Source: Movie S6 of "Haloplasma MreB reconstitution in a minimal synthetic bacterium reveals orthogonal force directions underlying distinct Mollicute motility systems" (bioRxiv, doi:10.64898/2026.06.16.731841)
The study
MreB is a bacterial actin homolog. The authors put mreB genes from Haloplasma contractile, a wall-less bacterium with seven of them, into the minimal synthetic bacterium JCVI-syn3B, and examine what different gene combinations do to cell shape and behaviour. The proteins fall into three phylogenetic clades, A, B and C; the number in each name denotes the genome operon.

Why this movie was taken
It is part of testing reduced sets of MreBs. Each panel is a different strain, with the parent ("syn3B original") for comparison. The opening layout has ten panels: the parent and strains expressing two MreBs (A1-C2 appears twice). The closing layout has eight: the parent and strains expressing one MreB. Labels name the expressed proteins; "Left" (blue) and "Right" (red) are the authors' handedness annotations. Live cells in buffer with methylcellulose, apparently phase contrast, no fluorescent marker. Scale bar 5 µm. The clock reads 0.0 s at first and 5.0 s at last; it probably restarts when the layout changes, but this is not stated.

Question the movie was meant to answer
What shape do cells of each strain have, and do they change shape or move over a few seconds, compared with the parent?

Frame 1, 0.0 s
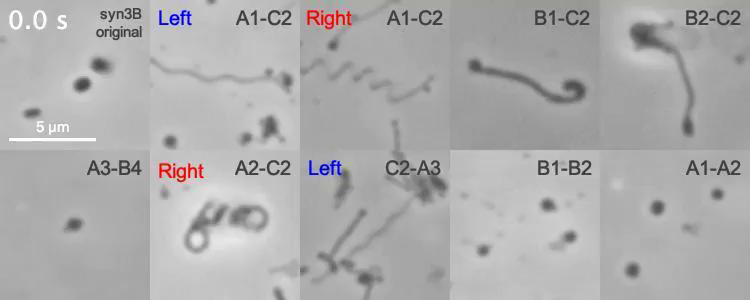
The cells here are JCVI-syn3B, a minimal bacterium derived from a mycoplasma, bounded by a membrane with no peptidoglycan wall. In walled rods, MreB polymerises with ATP on the inner membrane and shapes the cell largely by guiding wall synthesis. That route is closed here, so any shape that Haloplasma MreBs impose probably comes from filaments bending or stiffening the membrane itself. The experiment asks which pairs suffice to deform the cell, and whether their filaments also drive shape change or movement over seconds.

The parent cells are compact, round to oval and roughly 1 µm long, as expected with little internal scaffold. A3-B4, B1-B2 and A1-A2 cells look much the same, so two MreBs are not enough by themselves. Every strain carrying C2 contains elongated cells: wavy or helical threads in A1-C2, a hooked filament in B1-C2, a tail joining a bulky body to a terminal knob in B2-C2, looped coils in A2-C2, and straight and wavy filaments among clumps in C2-A3. C2 is thus the common factor, with its partner apparently tuning curvature, though the single-MreB strains must show whether C2 needs a partner. Both annotated hands occur in A1-C2, so that pair does not fix handedness. One frame cannot reveal motility.

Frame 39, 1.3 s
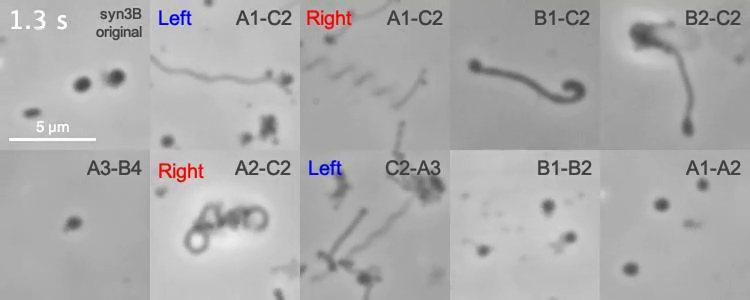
Over this first second the elongated C2 strains mostly hold their form, so whatever scaffold shapes them is stable on this timescale. The B1-C2 hook and the B2-C2 tail and knob barely change, and the C2-A3 filaments stay in place, with only a loose clump nearby shifting.

The clearest rearrangement is in A2-C2: gyres in the middle of the coil close the gap that separated two groups, while the end rings persist. Filament-driven bending could do this, but so could passive flexing of a springy coil. In right-handed A1-C2, the zigzag now resolves into separate oblique strokes and its end segment tilts more steeply. The helix has probably rolled or shifted in height, bringing one side of its turns into focus.

None of this yet shows propulsion. A parent cell with a small paler companion jumps roughly 1 µm early on, then jitters, and A1-A2 cells also wander. Brownian motion explains these movements and sets the baseline that active motility must exceed.

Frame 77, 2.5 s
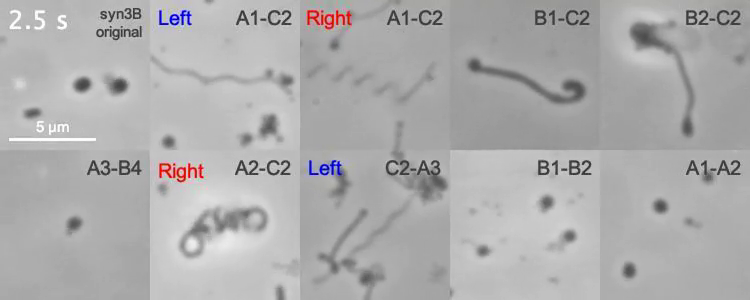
The A2-C2 coil keeps its turns and both end rings while the turns change places along the row. The middle gyres that crowded together earlier now resolve as separate turns, still without the gap seen at the start, and the ring at the lower end has drifted about 0.3 µm outward while the opposite ring stays put. A flexible helical cell bending and rolling under thermal forces would behave this way. Slow active bending remains possible, since a change of tilt or focus would look similar.

In right-handed A1-C2, the oblique strokes persist and the end segment shifts outward by a few tenths of a micrometre, so the helical form survives as the cell moves; no wave is seen travelling along it. The thick C2-A3 filament bows slightly, suggesting some flexibility, but the B1-C2 hook and the B2-C2 tail are still essentially fixed.

The parent cell with its companion only jitters back and forth, as do the round B1-B2 and A1-A2 cells. No C2 strain yet shows sustained, directed displacement beyond that.

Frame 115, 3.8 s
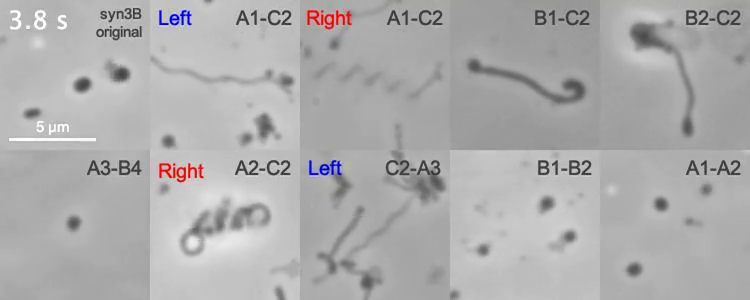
The A2-C2 cell continues to flex without losing its helical form, and the motion is irregular. The middle turns first crowd again, then a gap reopens among them around 3.1 s and stays open, and by about 3.5 s one turn projects sideways out of the row, while both end rings keep their shape. Turns gather, spread and shift in no consistent direction. A compliant coil buckling and rolling under thermal forces would do this, though irregular filament-driven bending is not excluded.

In right-handed A1-C2, the oblique strokes and the end segment shift together along the helix axis by about 0.6 µm, keeping roughly the same spacing. That suggests drift or rolling of a fairly rigid helix, rather than a travelling wave.

The parent cell and its companion pivot and also move about 0.6 µm, so passive motion alone matches that shift. B1-C2 and B2-C2 remain essentially fixed.

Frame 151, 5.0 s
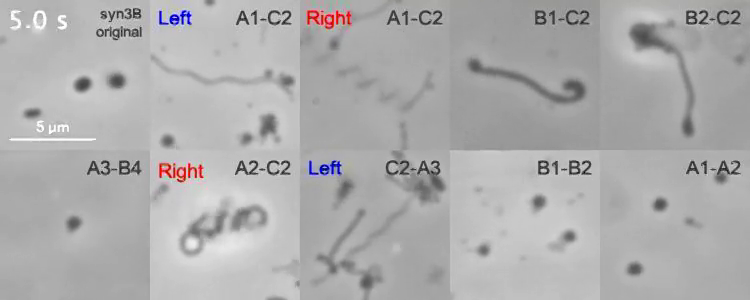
The A2-C2 coil stays in its buckled form. The turn that slipped sideways still projects from the row at 5.0 s, though more faintly, and the gap beside it remains open, with an end ring still visible at each end. The cell has therefore held one arrangement for about 1.5 s after a period of faster rearrangement. The helix is flexible but has not been seen to spring back. Thermal buckling with slow relaxation in the viscous medium could explain this, as could filaments that bend the cell and hold it there; the movie does not separate the two.

In right-handed A1-C2, the strokes and end segment move together by about half a micrometre or slightly more, largely undoing the drift of the previous second. The outermost turns blur while the nearer ones stay clear, so the helix probably tilts partly out of focus. A back-and-forth shift of the whole helix, with no wave travelling along it, points to passive motion.

An A1-A2 round cell wanders about 1 µm, farther than this helix, and the parent cell loses sight of its companion while jittering. B1-C2, B2-C2 and the C2-A3 filaments hold their shapes. Over five seconds, the C2 pairs show altered shape but no clear propulsion.

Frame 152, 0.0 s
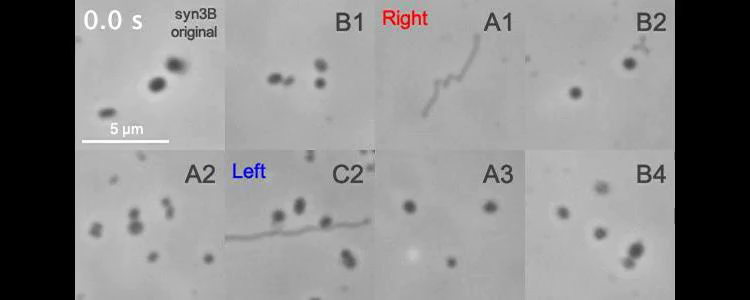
These are different strains, so the switch from pairs to singles is a comparison and not a change in the same cells. One MreB can be enough to reshape a wall-less cell: C2 alone gives a gently wavy filament at least 8 µm long, and A1 alone a thread of about 6 µm with a tight zigzag in its middle. Cells with B1, B2, A2, A3 or B4 stay round to oval, much like the parent. There is precedent among Spiroplasma MreBs, since SMreB2 alone makes syn3B filamentous and sometimes helical, while four other SMreBs alone do not [PMC9710875].

C2 therefore needs no partner, and A1 elongates cells too. The response is not uniform, however: round cells lie beside the C2 filament, and the authors report elongation in only 2.4% of A1-only and 0.4% of C2-only cells. These threads are selected rare cells, so the few round A1-A2 cells do not show that A2 blocks A1.

A1 is annotated right-handed and C2 left-handed, so each filament may impose its own twist, with competition perhaps explaining both hands in A1-C2. Right-handed A2-C2 suggests that A2, though these A2-only cells stay round, can alter C2's geometry.

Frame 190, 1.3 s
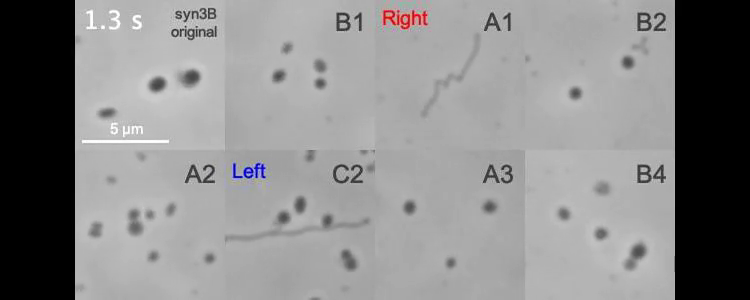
Neither MreB that elongates cells on its own produces visible shape change or movement here. The A1 thread keeps its central zigzag and the C2 filament keeps its gentle waves, with no bend travelling along either. An MreB scaffold could hold these shapes rigid, but adhesion to the glass would also suppress thermal bending, so stillness alone cannot measure stiffness. Neither shows the irregular flexing of the A2-C2 coil.

The movement is instead in round cells. In B1, a small cell leaves its larger neighbour, briefly swings back, then ends nearly 2 µm away. In A2, two touching cells part to about 1 µm between centres, one drifting toward the central pair. These are probably loosely attached cells coming apart by Brownian motion; late daughter separation is possible, but no constriction is resolved. A parent cell and its paler companion also pivot and shift about 1 µm, so none of this indicates MreB-driven motility.

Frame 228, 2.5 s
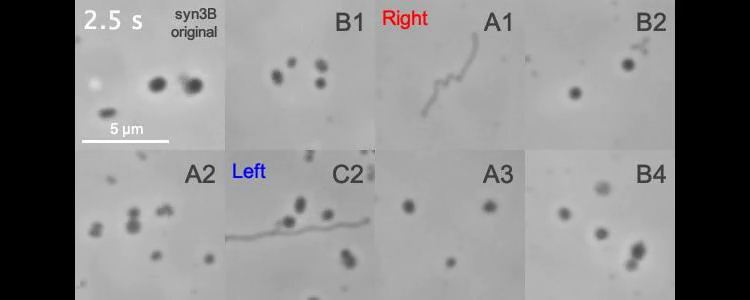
Separation of the round cells proves reversible, which fits diffusion better than the one-way parting of daughters I left open. In A2, the two cells that had drifted apart approach within about half a second, touch by roughly 2.1 s and then pivot together while still in contact. In B1, the small cell comes back to about 1 µm from its larger neighbour, which rocks from one tilt to the other. Chance re-encounter explains this, though a membrane tether too thin to resolve could also limit how far the partners stray. The parent cell and its paler companion swivel in the same way without any MreB.

C2 shows a useful contrast: two round cells beside the filament shift by a few tenths of a micrometre, one slightly away from it, while the filament keeps its place and waves. The A1 zigzag is also unchanged. Both threads are therefore either stiff or held to the surface, with no sign of propulsion.

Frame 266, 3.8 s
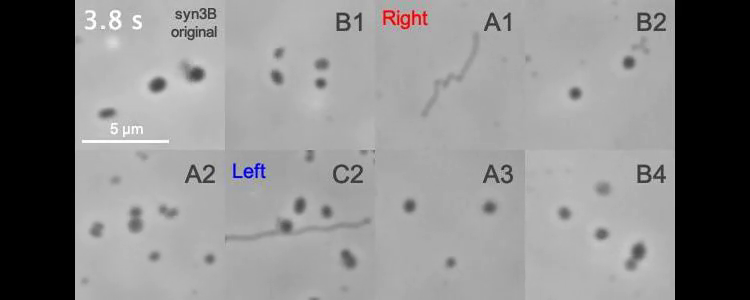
The round cells that met earlier stay together, so something probably holds them, and chance re-encounter alone now explains less. In A2, the rejoined pair keeps pivoting without parting, although earlier these cells moved apart within about a second. The parent cell shifts about 0.6 µm while its paler companion swings over its top and back, always in contact. Weak membrane adhesion or a short tether would allow this, with Brownian motion supplying the rotation. In B1, the small cell swings part of the way round its rocking neighbour at about 1.2-1.6 µm, which fits a longer, unresolved tether or simply slow diffusion. Because the parent does the same, MreB is not required.

In C2, a round cell moves about 0.3 µm and comes to overlap the filament, which does not visibly deflect. It may only pass above or below, so this is no test of stiffness. The A1 zigzag and the C2 waves persist, again without a travelling bend or propulsion.

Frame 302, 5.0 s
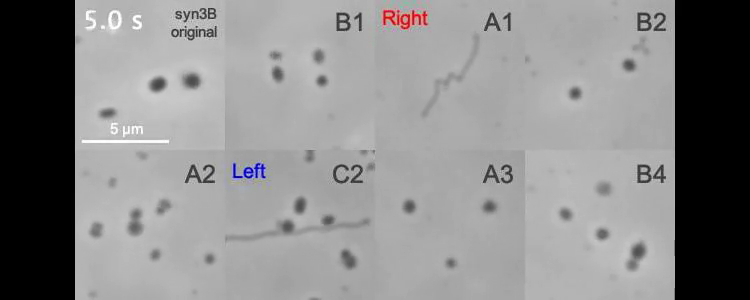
A1 and C2 end this sequence as they began, each holding a shape the parent lacks without producing visible movement. The A1 zigzag and the C2 waves stay in place, with no bend travelling along either thread. One MreB can therefore be enough to elongate a wall-less cell, but over five seconds these two show no active bending or propulsion. Surface attachment could still mask slow or weak force generation.

The round cells supply the motion. In C2, a second round cell approaches the filament by about 0.5 µm, mostly after 4.6 s, and ends at its edge. The filament again does not visibly bend, although contact in depth is unproven. The A2 pair swings round without parting, supporting the weak adhesion or tether proposed earlier. In B1, the small cell closes to about 1 µm from its neighbour while the other two cells spread slightly. The parent's companion is lost from view by 4.2 s, probably behind it or out of focus, so its attachment can no longer be followed.

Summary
JCVI-syn3B has no peptidoglycan wall, so MreB cannot shape it through wall synthesis. Haloplasma MreB filaments probably bend or stiffen the membrane directly, as purified MreB can when it tubulates liposomes [PMC5854468]. Among the pairs (first 0.0-5.0 s), every strain with C2 contained elongated cells: wavy or zigzag threads, a hook, a tailed body, coils and straight filaments. A3-B4, B1-B2 and A1-A2 cells stayed round to oval like the parent. Most elongated cells held their form. The A2-C2 coil was the exception: its middle turns closed a gap by about 1 s, resolved as separate turns by 2.5 s, reopened a gap at 3.1 s and pushed one turn sideways at about 3.5 s, an arrangement it still held at 5.0 s. Right-handed A1-C2 drifted about 0.6 µm and then largely back, as a whole.

Among the single strains (second 0.0-5.0 s), C2 and A1 each formed a thread that stayed still. B1, B2, A2, A3 and B4 cells remained round. Round cells, including the parent, jittered, pivoted or separated and re-met, consistent with Brownian motion and weak adhesion; the parent cell's mean-square displacement grew roughly in proportion to time, as diffusion predicts.

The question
The movie answers the shape question clearly for the cells shown, and the movement question only partly. Both 0.0 s frames show that C2, alone or paired, and A1 alone can give elongated cells, while the other singles and the pairs without C2 look like the parent. The single-MreB threads are rare examples: the authors report elongation in 2.4% of A1-only and 0.4% of C2-only cells. The 0.0, 2.5 and 5.0 s frames show A2-C2 changing conformation, but no strain shows sustained propulsion or a travelling wave. Round cells move as far as any elongated cell. By contrast, in the companion movie S5, B1-A1 and B1-A2 filaments kink, fold or loop within 5-10 s, so movement on that scale would have been visible here. A few selected cells per strain, five seconds, possible surface attachment and the same parent recording in both layouts prevent conclusions about frequency or weak, slow motility. I could not verify handedness independently.

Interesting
1. One MreB can elongate a wall-less cell, but seldom, and partners may change the twist. In syn3B, Spiroplasma SMreB2 alone also makes filaments, while particular pairs are needed for swimming [PMC9710875]. C2 is annotated left-handed alone but right-handed with A2, which may co-assemble and alter filament twist. The round A1-A2 cells could reflect interference by A2, but rarity of the A1 response explains them more simply. Low to moderate confidence; test with larger counts, protein levels, titrated A2 expression and cryo-electron tomography.

2. The A2-C2 coil rearranges while most other elongated cells stay still, and it does not return to its row within the movie. It may be more compliant, less attached, or actively bending. The rearrangement is clear but its cause is not, and elastic recovery was not seen. Test with longer recordings, ATP depletion, an ATPase-impaired MreB, non-stick surfaces, and optical tweezers.

3. Deformation is uneven along a cell and between cells. A1's zigzag is confined to its middle, B1-C2 and B2-C2 carry terminal knobs, and round cells lie beside the C2 filament. MreB may assemble patchily or only above a threshold, with knobs perhaps holding DNA and cytoplasm. The patterns are visible, the explanation speculative; test with tagged MreB, DNA and membrane stains, and single-cell expression.

